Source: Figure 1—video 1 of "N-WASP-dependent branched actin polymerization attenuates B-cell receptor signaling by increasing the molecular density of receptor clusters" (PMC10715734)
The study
The authors place mouse splenic B cells on lipid bilayers carrying a Fab' fragment that binds the B-cell receptor, and test how actin regulators affect the shape of the contact and receptor signaling.

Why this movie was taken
It compares live cells with the Arp2/3 complex or its upstream activators N-WASP and WASP perturbed. Imaging is label-free interference reflection microscopy (grey), which shows the membrane area contacting the bilayer (contact zone). Seven panels, one representative cell each. A: wild-type cells with CK-689 (inactive control) or the Arp2/3 inhibitor CK-666 (50 µM), added at the start of incubation (labelled before spreading) or at 2 min (after spreading). B: DMSO (vehicle) or wiskostatin (Wisko, N-WASP inhibitor, 10 µM). C: Flox control or B-cell-specific N-wasp knockout (cNKO). D: wild type (WT) or Wasp knockout (WKO). One frame per 2 s, played 20x; clock in min:sec, zero when the contact zone first appears, blank at first, ending at 05:00. 37 °C. Scale bar 2 µm.

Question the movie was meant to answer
How does the contact zone change over time, and does it differ between each treatment or genotype and its control?

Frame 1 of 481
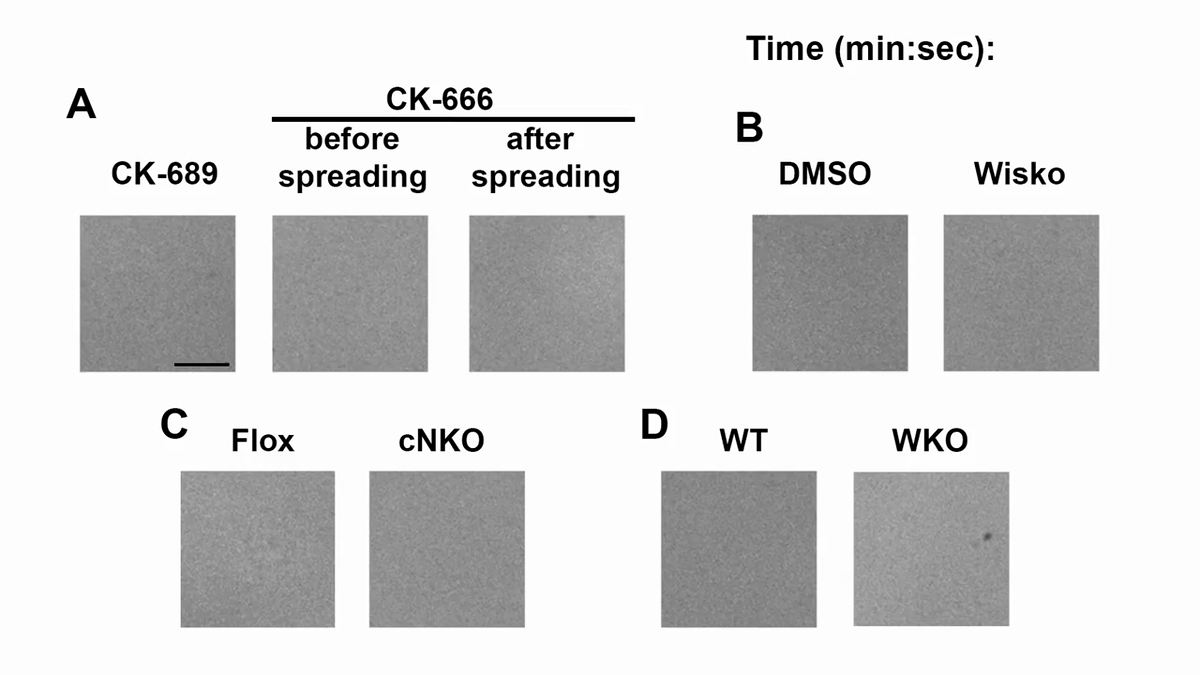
No B cell has yet engaged the bilayer: the fields show little but even background, and the clock is blank. Interference reflection contrast depends on how closely membrane approaches the bilayer, so a rounded cell coming down should first show as interference rings and then darken where its membrane is pressed close. A barely visible mottling in the Flox field may be a cell still high above the surface; the single dark speck in the WKO field is too small and isolated to call a contact zone.

The system is a mouse splenic B cell meeting membrane-tethered Fab′ that binds its B-cell receptor (BCR), mimicking antigen on another cell's surface. In earlier work, BCR binding triggers kinase signaling that remodels cortical actin. The cell first spreads, pushing its edge outward and engaging more receptors, then contracts, drawing receptor clusters together as signaling is turned down. WASP and N-WASP activate the Arp2/3 complex, which nucleates branched actin. Such networks can push membrane outward, but they may also supply filaments that are later reorganised for myosin-driven contraction.

The experiment separates these roles by inhibiting Arp2/3 before or after spreading, and by inhibiting or deleting N-WASP or deleting WASP. Impaired spreading would indicate a need in protrusion, whereas normal spreading followed by a persistently large contact would point to contraction. This empty bilayer is the baseline, so it shows no treatment effect yet.

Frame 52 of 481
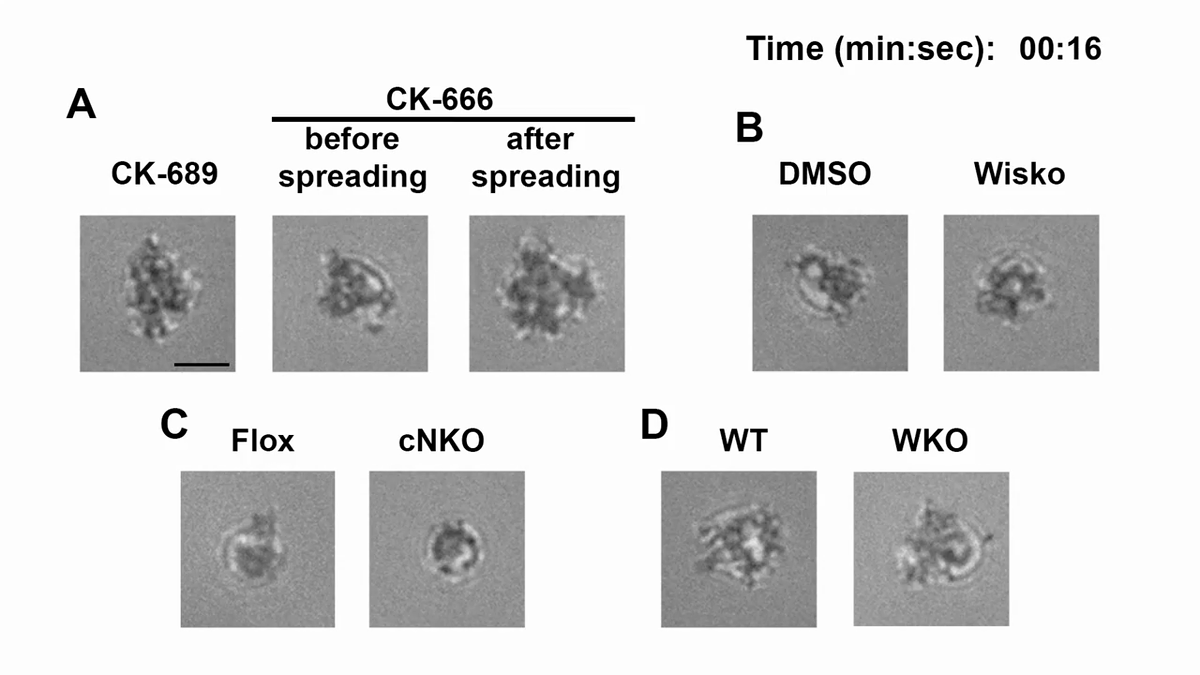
The B cells have settled onto the bilayer and begun spreading, probably as their BCRs bind Fab′ and hold the membrane down. Each cell first appears as concentric interference rings, from a rounded underside still above the surface. Within about 16 s, ragged dark contacts replace much of these patterns. Several begin on one side and extend short projections, suggesting that protrusions or microvilli make the first attachments; arcs remaining in the CK-666-before, DMSO and WKO cells mark membrane not yet closely apposed.

The CK-666-after cell, still drug-free, is well ahead at about 6.6 µm². The CK-666-before cell has attached almost as much membrane as CK-689 (about 4.2 and 4.4 µm²), so Arp2/3 inhibition has not visibly weakened the first adhesion; its overall outline is only slightly smaller. The cNKO contact is compact and round, but its Flox control is just as small; Wisko and DMSO are similar. WKO already reaches as widely as WT, though part of its outline is arcs of unattached membrane. Differences in landing could explain such early variation.

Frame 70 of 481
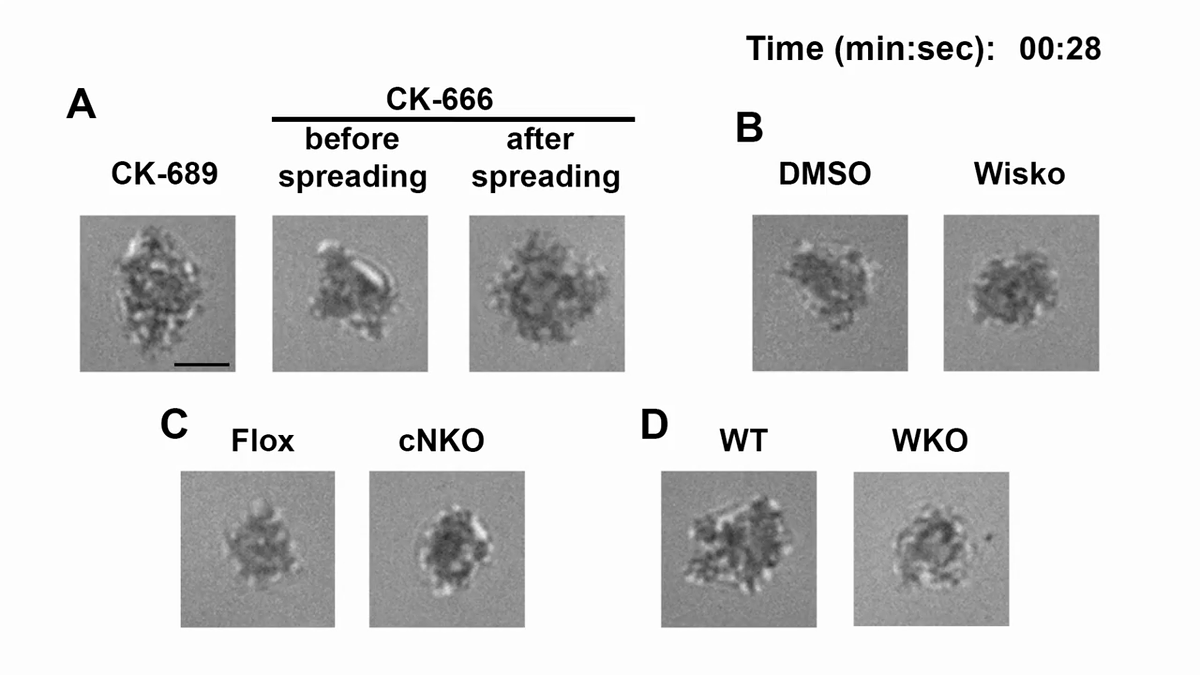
The B cells are converting scattered footholds into more continuous contacts. Membrane between the first attachments comes down to the bilayer while the edges keep advancing, probably because actin pushes the membrane and new BCR–Fab′ bonds hold it there. In the drug-free CK-666-after cell, the pale gaps mostly close by about 22 s and outward growth then slows. The WT cell fills its interior and extends ragged projections, more than doubling its attached area. The DMSO, Wisko and Flox cells lose most of their interference arcs as the underside flattens.

The CK-666-before cell now falls behind CK-689: it grows only from about 4.2 to 5.4 µm² while CK-689 reaches 7.8, and a bright arc along one flank has yet to settle. That is consistent with weakened Arp2/3-driven protrusion, but tilted landing could also explain it, and the untreated DMSO and Flox cells are no larger. The cNKO contact expands and becomes irregular, so losing N-WASP does not block spreading here; Wisko likewise forms a filled, compact contact. WKO attaches more membrane, but its contact is now smaller and patchier than WT. No cell is clearly contracting yet.

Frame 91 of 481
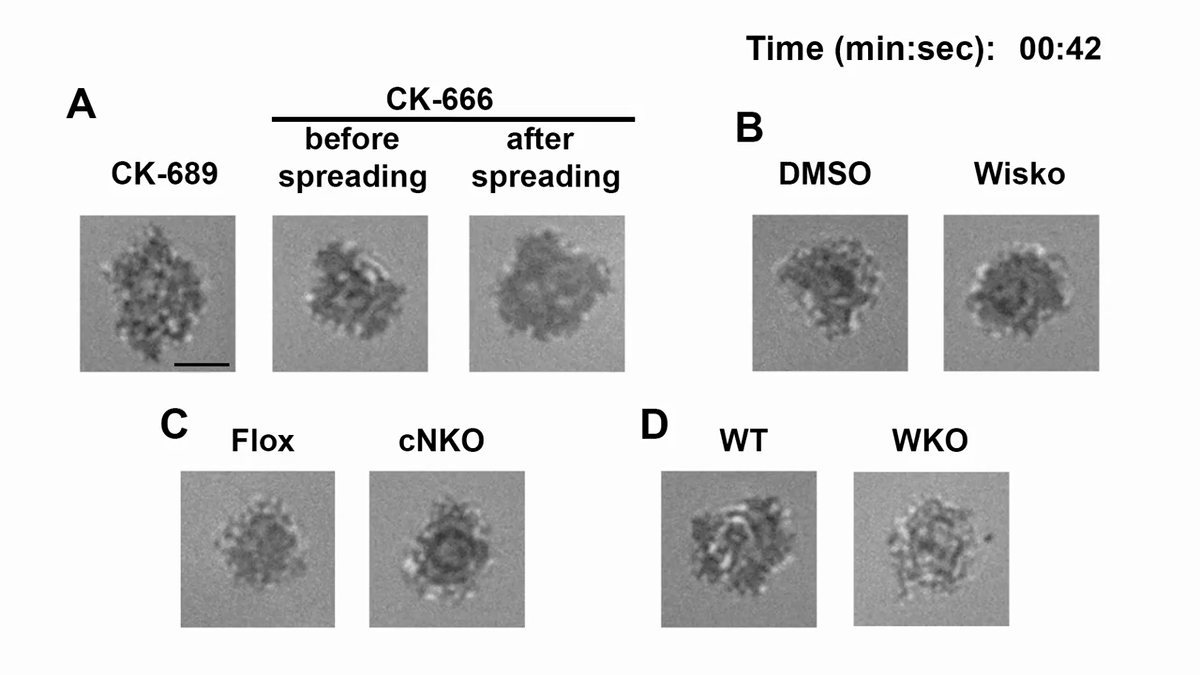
The B cells are all still spreading, but by different routes. The DMSO, Wisko and cNKO cells push ragged margins outward, probably by local actin assembly with new BCR–Fab′ bonds holding each advance, so loss or inhibition of N-WASP is not stopping protrusion; CK-689 and Flox also enlarge. The CK-666-before cell gains about 2.5 µm², as much as CK-689 does in the same 14 s, as the arc along its flank shrinks, so tilted landing may account for much of its early lag. Arp2/3-independent actin, or adhesion itself, could carry this advance.

The drug-free CK-666-after cell gains little area while its contact becomes more even; its abrupt paling at 00:42 is a focus slip, because actin in the companion recording of this cell blurs at the same moment. The WT cell keeps its outline but develops curved bright bands inside, suggesting that central membrane has lifted or rippled; rings in cNKO and Wisko similarly suggest uneven height. WKO extends its margin but remains patchy, so its adhesion lags behind its reach. No cell shows sustained contraction.

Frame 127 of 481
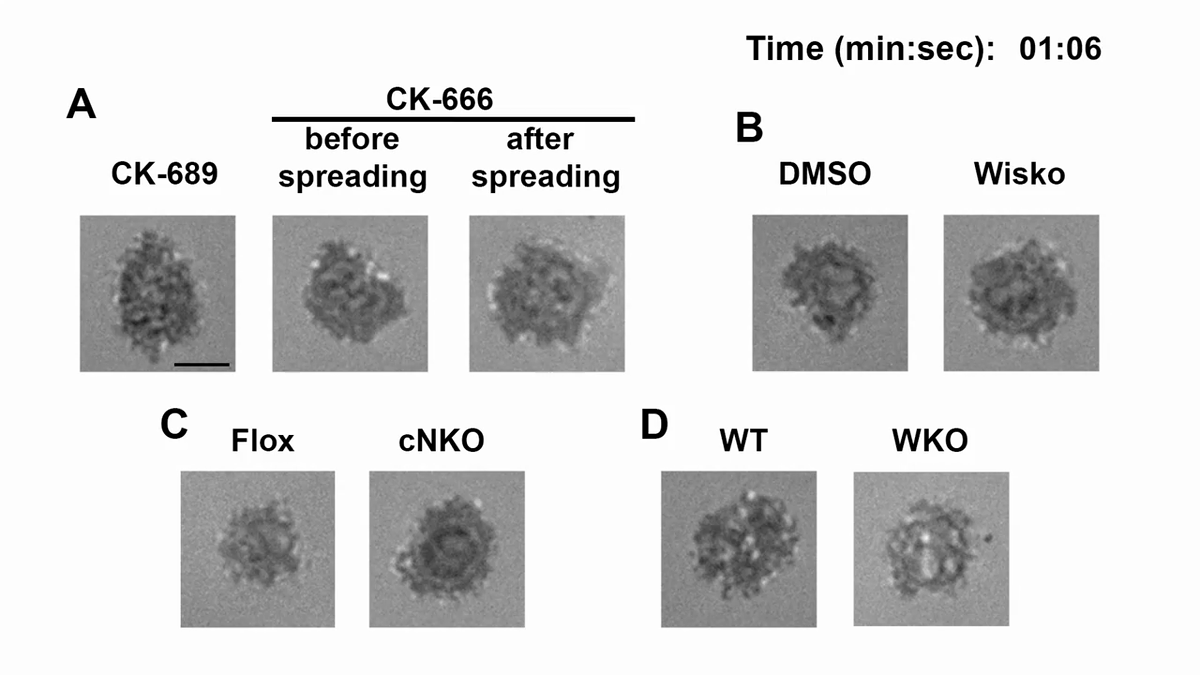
Most contacts are reaching their greatest extent, while the N-WASP-deficient ones keep going. The Wisko and cNKO cells gain about a third more attached area as membrane around their margins settles onto the bilayer, so protrusion continues with N-WASP inhibited or absent. Among the controls, CK-689 peaks near 10.7 µm² at about 00:54 and then holds, its sides only slightly narrower, so contraction has at most just begun. Flox peaks at about the same time and slips back a little. DMSO draws in its side projection while still filling in, so its outline stalls although its attached area grows. WT is also at its fullest, near 10 µm².

The CK-666-before cell fills in along its lagging flank, leaving a small unattached spot; it is slow rather than unable to spread. The still drug-free CK-666-after cell briefly lifts one edge at 00:54–00:58, then partly re-adheres, showing that attachment is reversible. In WT, the curved bands break into scattered spots, so they were transient ripples rather than lasting central detachment. WKO draws in a trailing projection and rounds up as it gains attachment, but its centre remains poorly attached.

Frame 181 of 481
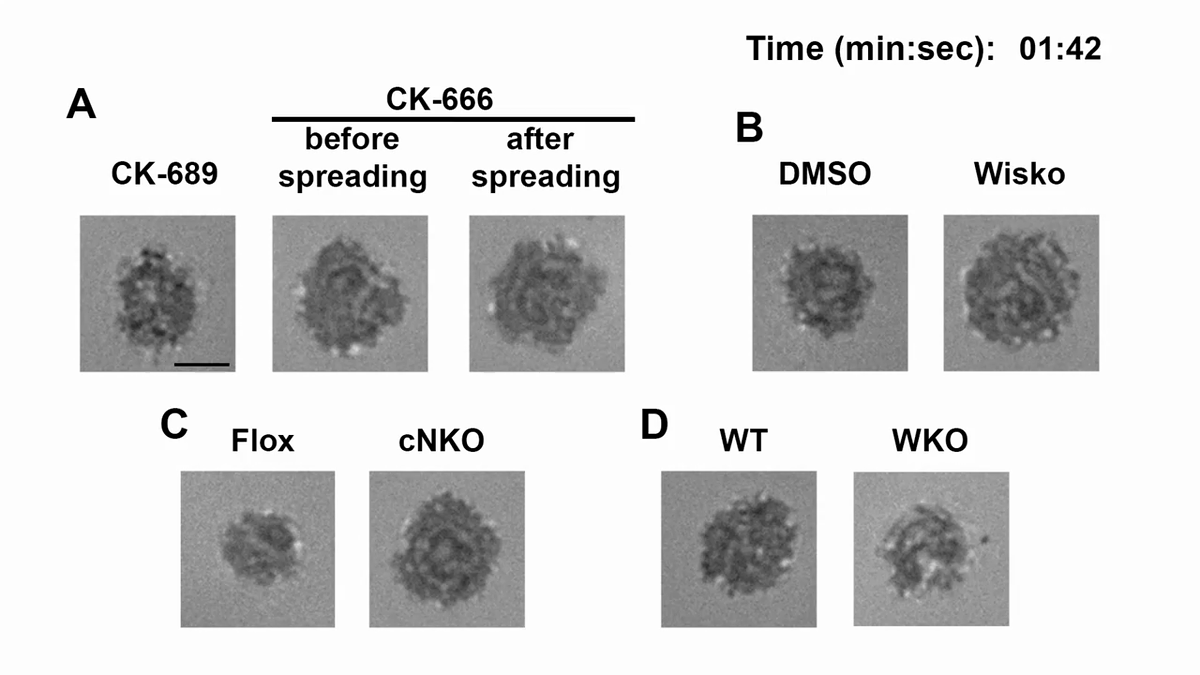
The control and N-WASP-deficient cells are now diverging. The CK-689 cell falls from about 10.4 to 8.9 µm², mainly by shortening along its long axis after narrowing slightly before, so inward pulling from several sides explains its shrinkage better than one-sided retraction, probably with actomyosin drawing in the edge. The DMSO cell withdraws its remaining pointed projection and rounds up with little loss of area, Flox becomes slightly more compact, and WT tightens only marginally as its interior adheres more evenly.

By contrast, the Wisko cell spreads by about another third into a broad disc and cNKO still gains margin, suggesting that without N-WASP activity protrusion outlasts the switch to contraction. The CK-666-before cell also keeps enlarging and, at about 11.7 µm², now exceeds the largest contact CK-689 made, so Arp2/3 inhibition has slowed spreading here rather than capped it early. The CK-666-after cell, drug-free until 02:00, shows no contraction, so contraction is not synchronised even among untreated cells.

WKO membrane settles across much of the centre after about 01:12, so its poor central adhesion was partly a delay; a gap persists near one margin. Its outline meanwhile begins to draw in, by roughly a tenth.

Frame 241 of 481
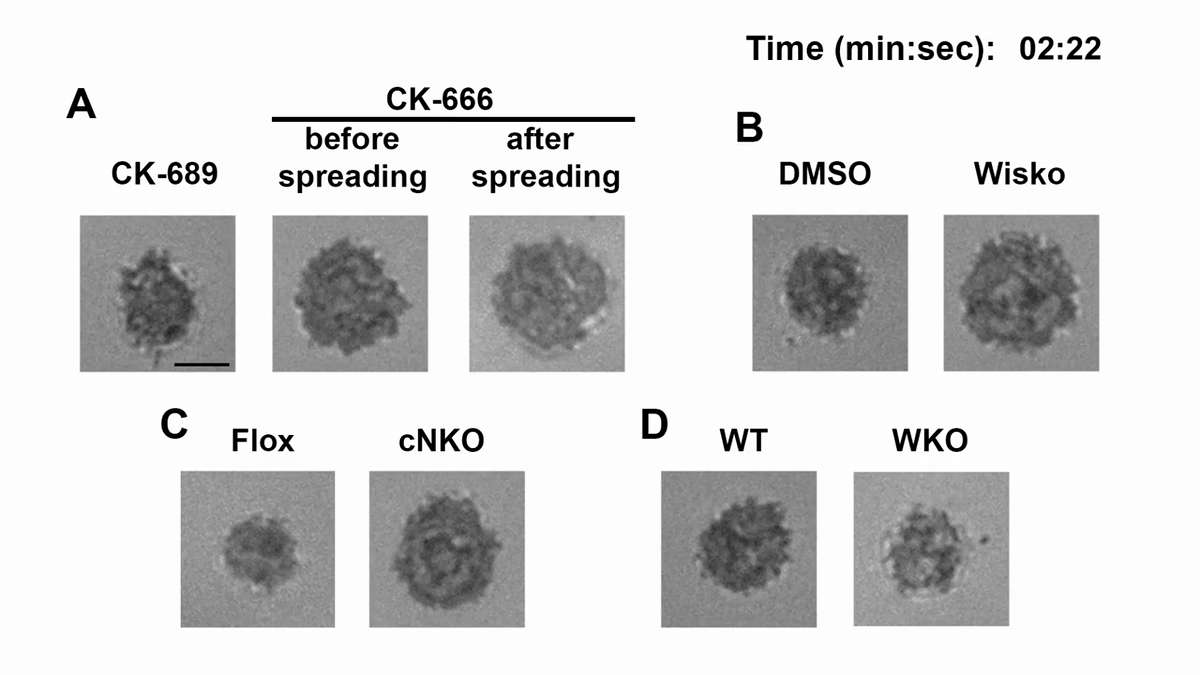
The large N-WASP-deficient contacts are now close to their limit: Wisko and cNKO still gain roughly 5–10%, far more slowly than before, and keep broad outlines with pale rings that suggest gently corrugated membrane. This adds delayed or failed contraction to the prolonged protrusion. Their DMSO and Flox controls stay small and tighten only slightly. The CK-689 cell goes on shrinking, from about 8.9 to 8.0 µm², though more slowly. The CK-666-before cell nears a plateau without contracting, as expected if Arp2/3-built actin also supports later inward pulling.

The CK-666-after cell changes soon after drug addition at 02:00: its ragged margin becomes rounder and smoother, perhaps as branched-actin projections collapse, and bright spots suggest local membrane lifting. Its contact does not shrink but expands by about a tenth. The background brightens at the same time while actin in the companion recording of this cell stays sharp, so the paling is probably an illumination disturbance from adding the drug, rather than lost adhesion.

WKO closes most of its marginal gap by about 01:54, then narrows; losing WASP does not prevent this cell from drawing inward. WT tightens only slightly.

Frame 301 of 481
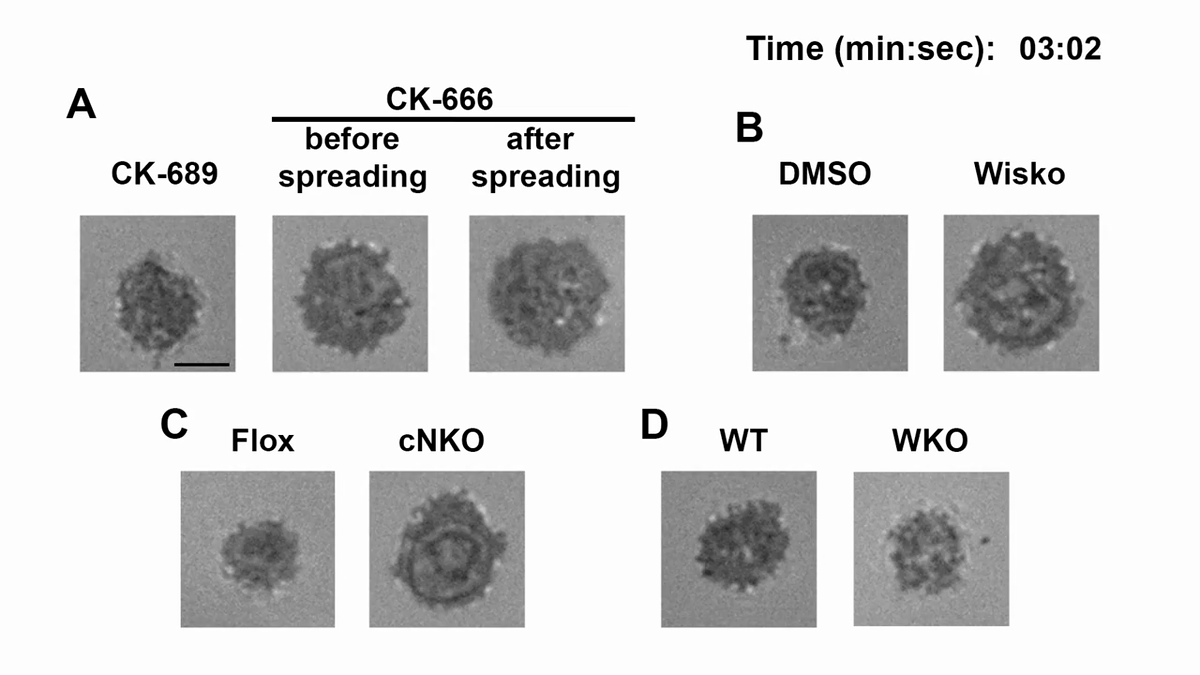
The contacts now differ mainly in whether a cell has kept its spread area. The CK-689, DMSO and Flox cells stay small and barely change, while Wisko, cNKO and CK-666-before remain broad with finely toothed margins. Small projections come and go there with almost no net growth or retraction, as if local protrusion continues but coordinated inward pulling is missing.

In cNKO a pale ring sharpens inside the contact, probably a ridge of slightly raised membrane. It does not close inward or draw the edge with it, so it is not evidence of contraction; the actin beneath is unseen.

The CK-666-after cell is not only still spread a minute after drug addition but slightly larger, suggesting that contraction needs Arp2/3 even once spreading is complete, while some outward movement does not. Its contact darkens again as the background recovers and fine scallops reappear, so the smooth margin was short-lived; a few lifted spots persist. WT keeps tightening, losing roughly another twelfth of its area, with no abrupt retraction. WKO stays small, its adhesion flickering in patches.

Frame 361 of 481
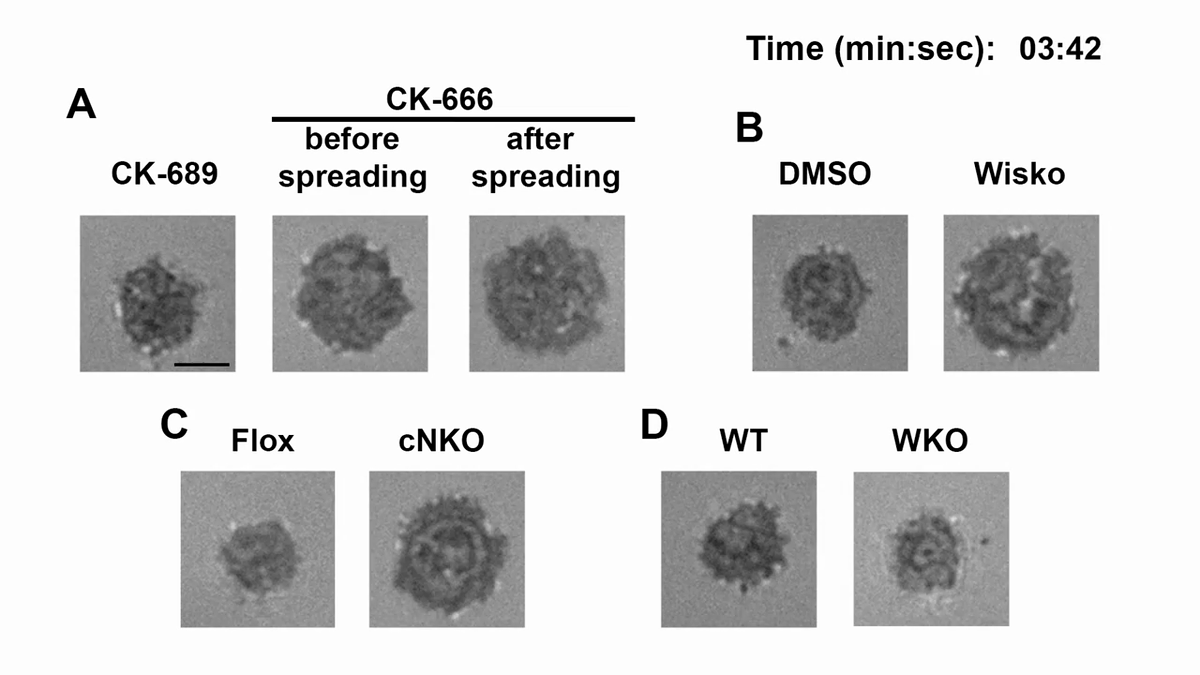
The two outcomes are drawing further apart. The WKO cell draws in its flanks and becomes more compact, leaving a pale fringe that probably marks membrane peeled from the bilayer but still overhanging it. WT also narrows by a further 8% or so as one flank recedes. Contraction therefore continues without WASP, plausibly using Arp2/3 activated by N-WASP.

On the broad side, cNKO gains roughly 8% and the CK-666-after cell about 10%, reaching some 16 µm²; the actin footprint in the companion recording of that cell widens too, so this is real spreading under the drug and not a contrast change. Wisko and CK-666-before hold nearly steady. Their margins keep exchanging small teeth and notches, and the CK-666-after cell repeatedly lifts and re-adheres at one flank, so these edges are dynamic but show no sustained inward pulling. Wisko gains pale central patches without shrinking, suggesting local detachment.

The cNKO ring persists, but a fainter one is now visible in the compact DMSO cell, so such ridges do not distinguish failed contraction. CK-689 and Flox hardly change. Flox never spread far, so its small contact is weaker evidence for contraction than CK-689's measurable shrinkage.

